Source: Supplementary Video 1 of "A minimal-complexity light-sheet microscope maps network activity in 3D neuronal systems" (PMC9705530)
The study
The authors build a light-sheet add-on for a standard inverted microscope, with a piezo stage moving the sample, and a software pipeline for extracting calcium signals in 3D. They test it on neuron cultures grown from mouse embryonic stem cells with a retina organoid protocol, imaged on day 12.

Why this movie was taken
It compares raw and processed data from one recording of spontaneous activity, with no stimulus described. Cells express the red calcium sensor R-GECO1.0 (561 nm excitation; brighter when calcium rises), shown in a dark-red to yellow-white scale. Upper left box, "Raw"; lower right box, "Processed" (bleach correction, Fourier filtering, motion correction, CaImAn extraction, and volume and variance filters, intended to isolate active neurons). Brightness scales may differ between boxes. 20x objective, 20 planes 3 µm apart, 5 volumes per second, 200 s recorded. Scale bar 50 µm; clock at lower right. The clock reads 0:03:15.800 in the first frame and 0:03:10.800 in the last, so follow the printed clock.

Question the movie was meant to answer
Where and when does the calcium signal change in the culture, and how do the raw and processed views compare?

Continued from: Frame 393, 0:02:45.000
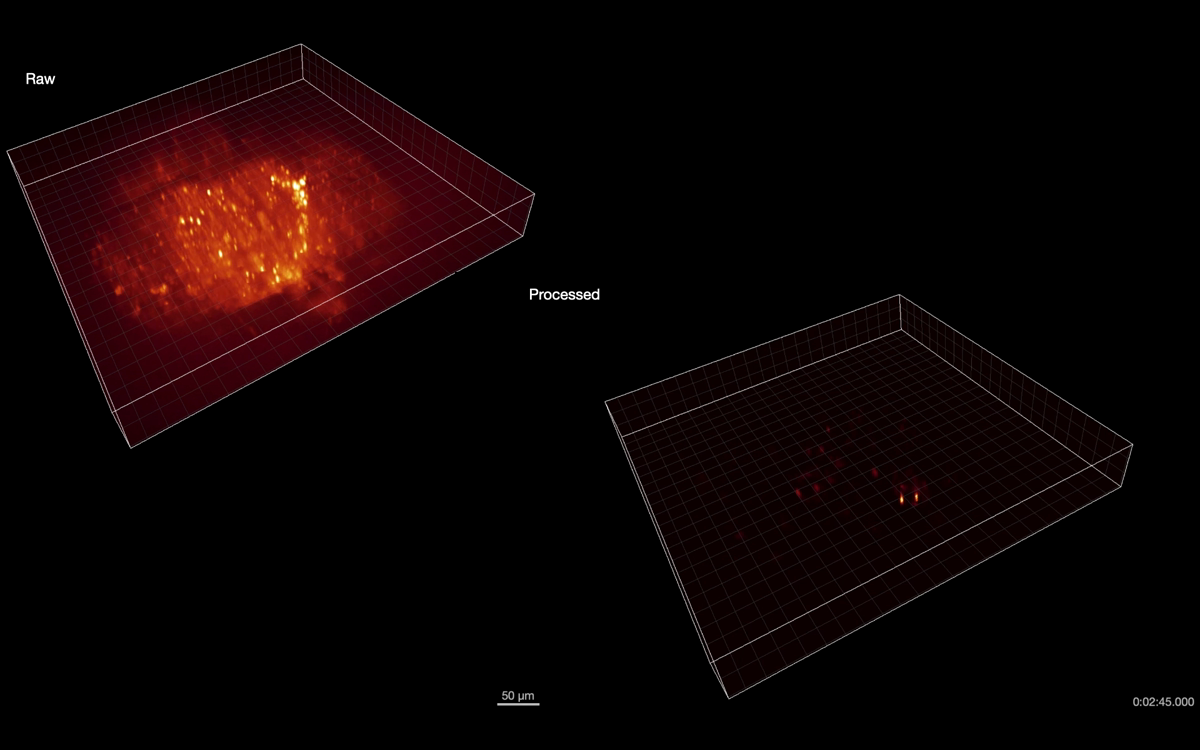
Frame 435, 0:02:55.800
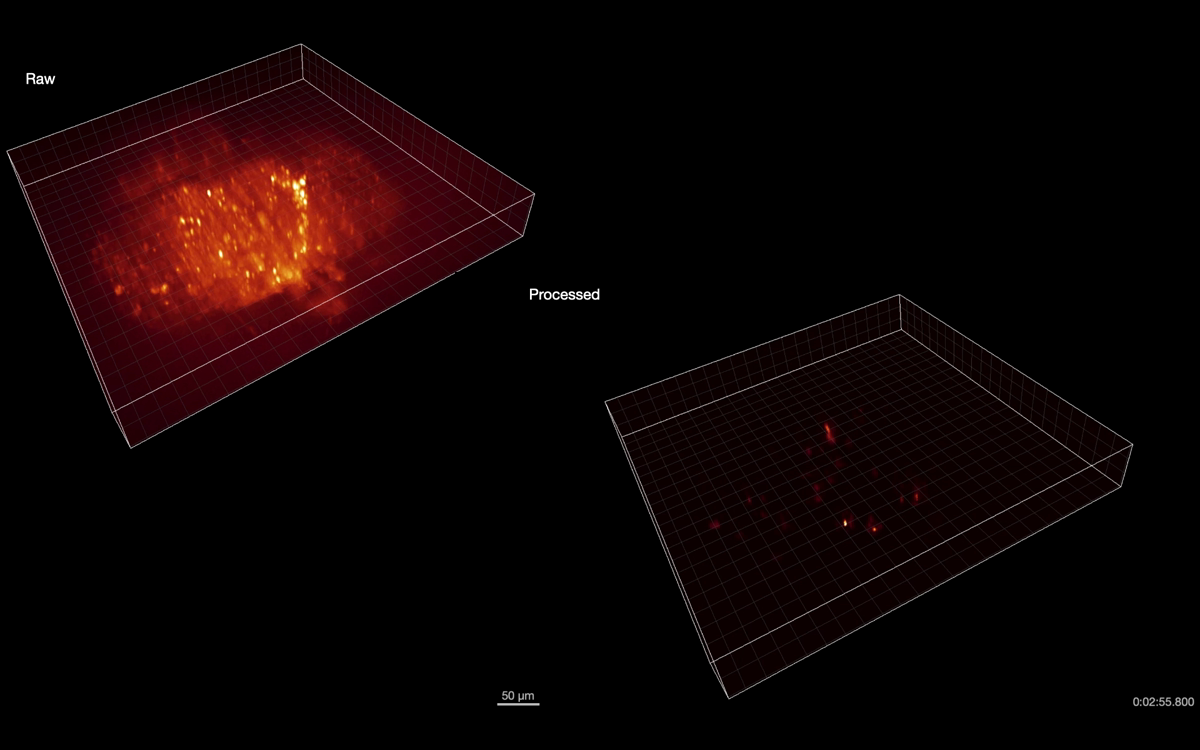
Calcium activity leaves the rim pair and returns to the front margin, while the back of the central mass recruits more signal. The outer cell of the pair dims by about 167 s, but its neighbour stays high to about 170 s and then fades in steps. After being active together they clear calcium separately, which argues against strong coupling and suggests each cell ends its own calcium entry or store release.

At the front margin, a cell that had shown only weak flickers before reaches a sustained level: it appears near 169 s, is strong by 172 s and holds. The cell that dominated this margin from 122 to 162 s lies about 35 µm away and follows more weakly, faint at 170 s and clear by 172-173 s. Their staggered rise could be slow recruitment, a shared local input or chance; the margin holds several excitable cells rather than one that keeps restarting.

At the back of the central mass, one cell strengthens by 167 s, and between 174 and 176 s the signal extends into an adjoining spot, probably a touching neighbour or another part of the same cell. Two flank cells also appear by 176 s, too far off for direct spread. No raw change can be matched clearly to these events.

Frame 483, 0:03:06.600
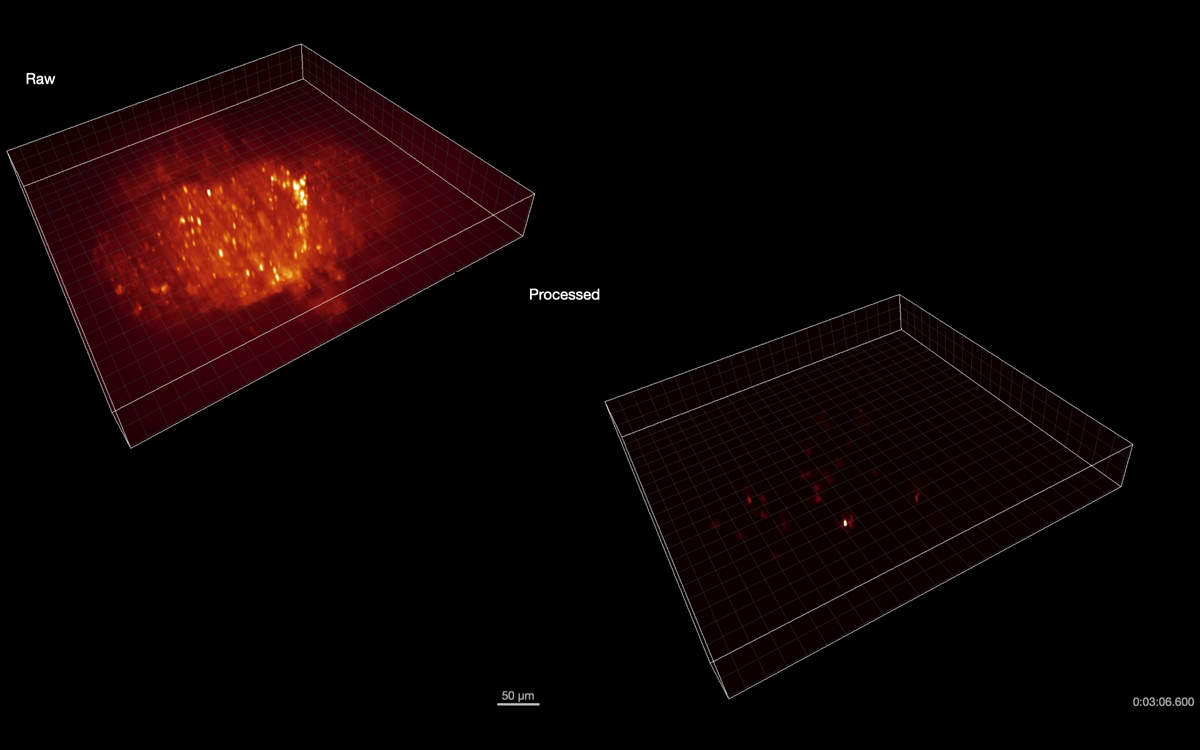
Calcium activity drains from the back of the central mass and the outer flank while the front-margin cell surges again, so the turnover still has no common onset. That cell dims from about 177 s without going dark, then surges from about 183 s to become by far the brightest, probably through renewed firing or store release. Its neighbour roughly 35 µm away fades with it and is gone by 179-180 s but does not return, which weakens recruitment as the link between them. A spot touching the front-margin cell appears by 184 s, perhaps a coupled neighbour or signal leaking in during extraction.

The two adjoining spots at the back stay high to about 183-184 s, then nearly vanish by 186.6 s; this shared decline fits one cell or a coupled pair. On the front rim, one cell peaks near 181 s as its neighbour about 18 µm away dips, then they reverse, suggesting handover or imperfect demixing. One flank cell clears as another brightens. No raw change can be matched clearly to this turnover.

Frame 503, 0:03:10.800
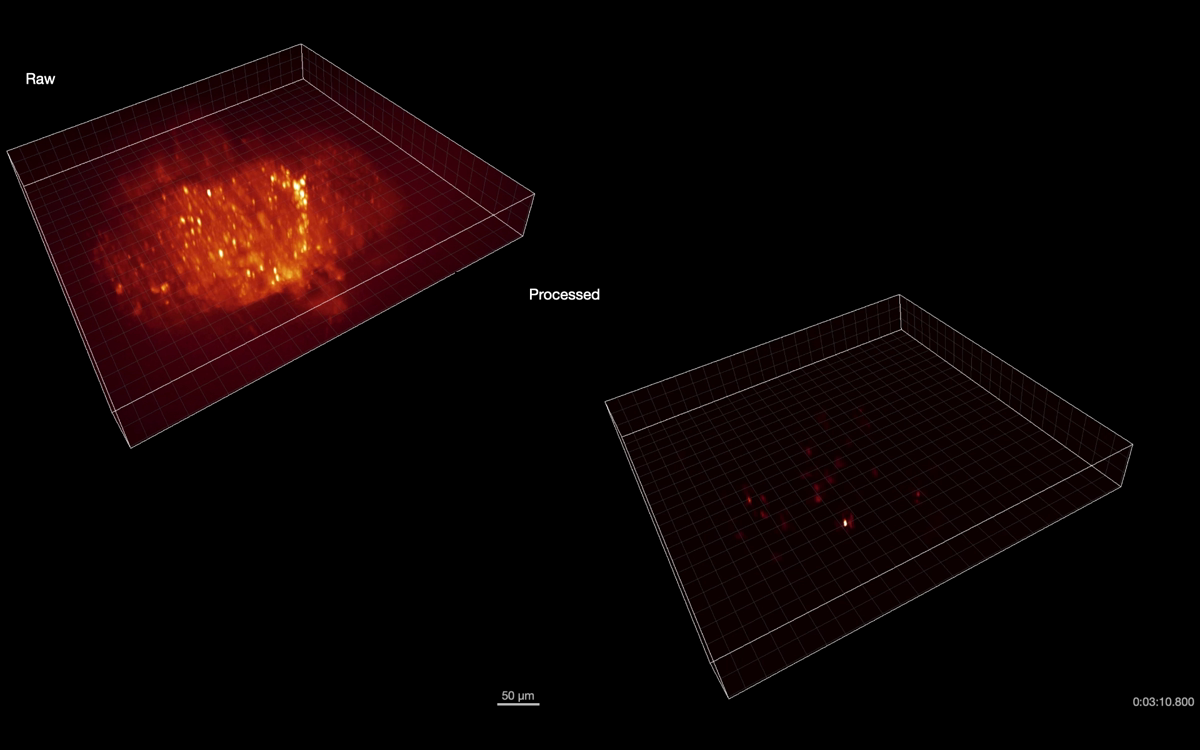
The front-margin cell keeps its calcium high while weaker activity turns over around it. It stays by far the brightest for these four seconds, extending its surge since about 183 s to at least 7 s, so continuing calcium entry or store release is likelier than one transient. The touching spot also remains, still compatible with coupling or signal leakage. This is the same position as the strong cell that opened the movie at 195.8 s and was still lit at 199.6 s, so its episode probably lasts over 16 s.

On or just outside the front rim, a cell dims by about 189 s without going fully dark, and a faint outer-flank cell disappears. Two cells farther back in the central mass, roughly 35-40 µm apart, brighten modestly by about 190.6 s, too weakly to show that one triggered the other.

Across the recording, the processed view shows scattered, slow episodes in single cells or small groups and no culture-wide wave. Most cells light up strongly only once, so this is a relay of many cells rather than repeated firing by a few; some could be progenitors. Many of the same episodes appear in the raw view, but several seconds early at first and nearly 20 s late by the middle of the recording.

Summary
Neurons raise cytosolic calcium when voltage-gated channels open or stores release it, and pumps then clear it; R-GECO1.0 reports both phases. In the processed view, small, changing sets of cells hold calcium high, typically for 5-20 s and in a few for over 30 s, probably through repeated firing, sustained entry or store release. Most cells light up strongly only once. From 0 to 44 s, activity passes between the rim, central mass and flank. The most cells overlap near 55 s, and one flank cell stays high until about 79 s. A patch in the central mass rises near 88 s and is faint by 100 s; activity restarts near 105 s, then favours the front and rim. One front-margin cell dominates from about 183 s to the final 190.8 s, and is still lit in the 195.8-199.6 s segment that opens the movie. No culture-wide wave appears.

The front margin holds at least four separate cells, 12-60 µm apart, active in turn: near 28-48 s, 69-91 s, 107-178 s on and off, and from 169 s. The raw tissue also moves slightly.

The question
Largely, with one warning: the two boxes are not in step. At most positions where a processed cell lights up, the raw cluster brightens too, by about a third at the median. But the raw event comes 5-8 s earlier near 15-30 s, almost together at 45-65 s, 6-7 s later by 75-85 s, and 12-19 s later between 95 and 130 s. Comparing the boxes at one clock time therefore makes the raw view look inert when it is not. Good pairs are the flank cell (processed peak 65 s, raw 68 s), the curved patch (95 and 107 s) and the side cell (118 and about 137 s, mid-episode). The raw view also jumps once, just before the movie's opening, while the processed view jumps at the clock restart. This is probably a rendering mismatch, not biology; it leaves durations uncertain by about a fifth, because one view must be stretched. Processing isolates activity that the steady glow obscures. Raw episodes are also seconds long, so filtering does not create the slow kinetics. Late events, after about 150 s, have no clear raw match, and neuronal identity is untested.

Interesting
1. The flank and the far side of the raw mass creep toward the bright rim by about 6-7 µm over 190 s, while the rim moves about 1 µm and tissue beyond it hardly at all. The paper's own fixed beads stay within about 0.2 µm for 30 min, so stage drift is an unlikely cause. That leaves contraction, settling or swelling of the tissue. I am confident of the movement, not of its cause. Track raw cells in 3D with and without a myosin inhibitor.

2. Neighbouring signals 12-25 µm apart start within a second of each other far more often than chance (5 pairs against about 0.6 expected). Lags of 1-8 s between neighbours are no commoner than chance. That favours coupled pairs, or single cells split by extraction, over the slow ATP or IP3 handovers I guessed at. Confidence is moderate. Block gap junctions, and check each pair in the raw stack.

3. The activity does not resemble large embryonic retinal waves, which spread at about 180 µm per second; small non-propagating events are also known there (PMC9988258). R-GECO1 decays by half in under a second after ten spikes (PMC3586699), so these long episodes need sustained calcium entry or release. Immature neurons or progenitors could do this. Block sodium channels, nicotinic and P2 receptors and store release separately, then stain for progenitor and neuron markers.

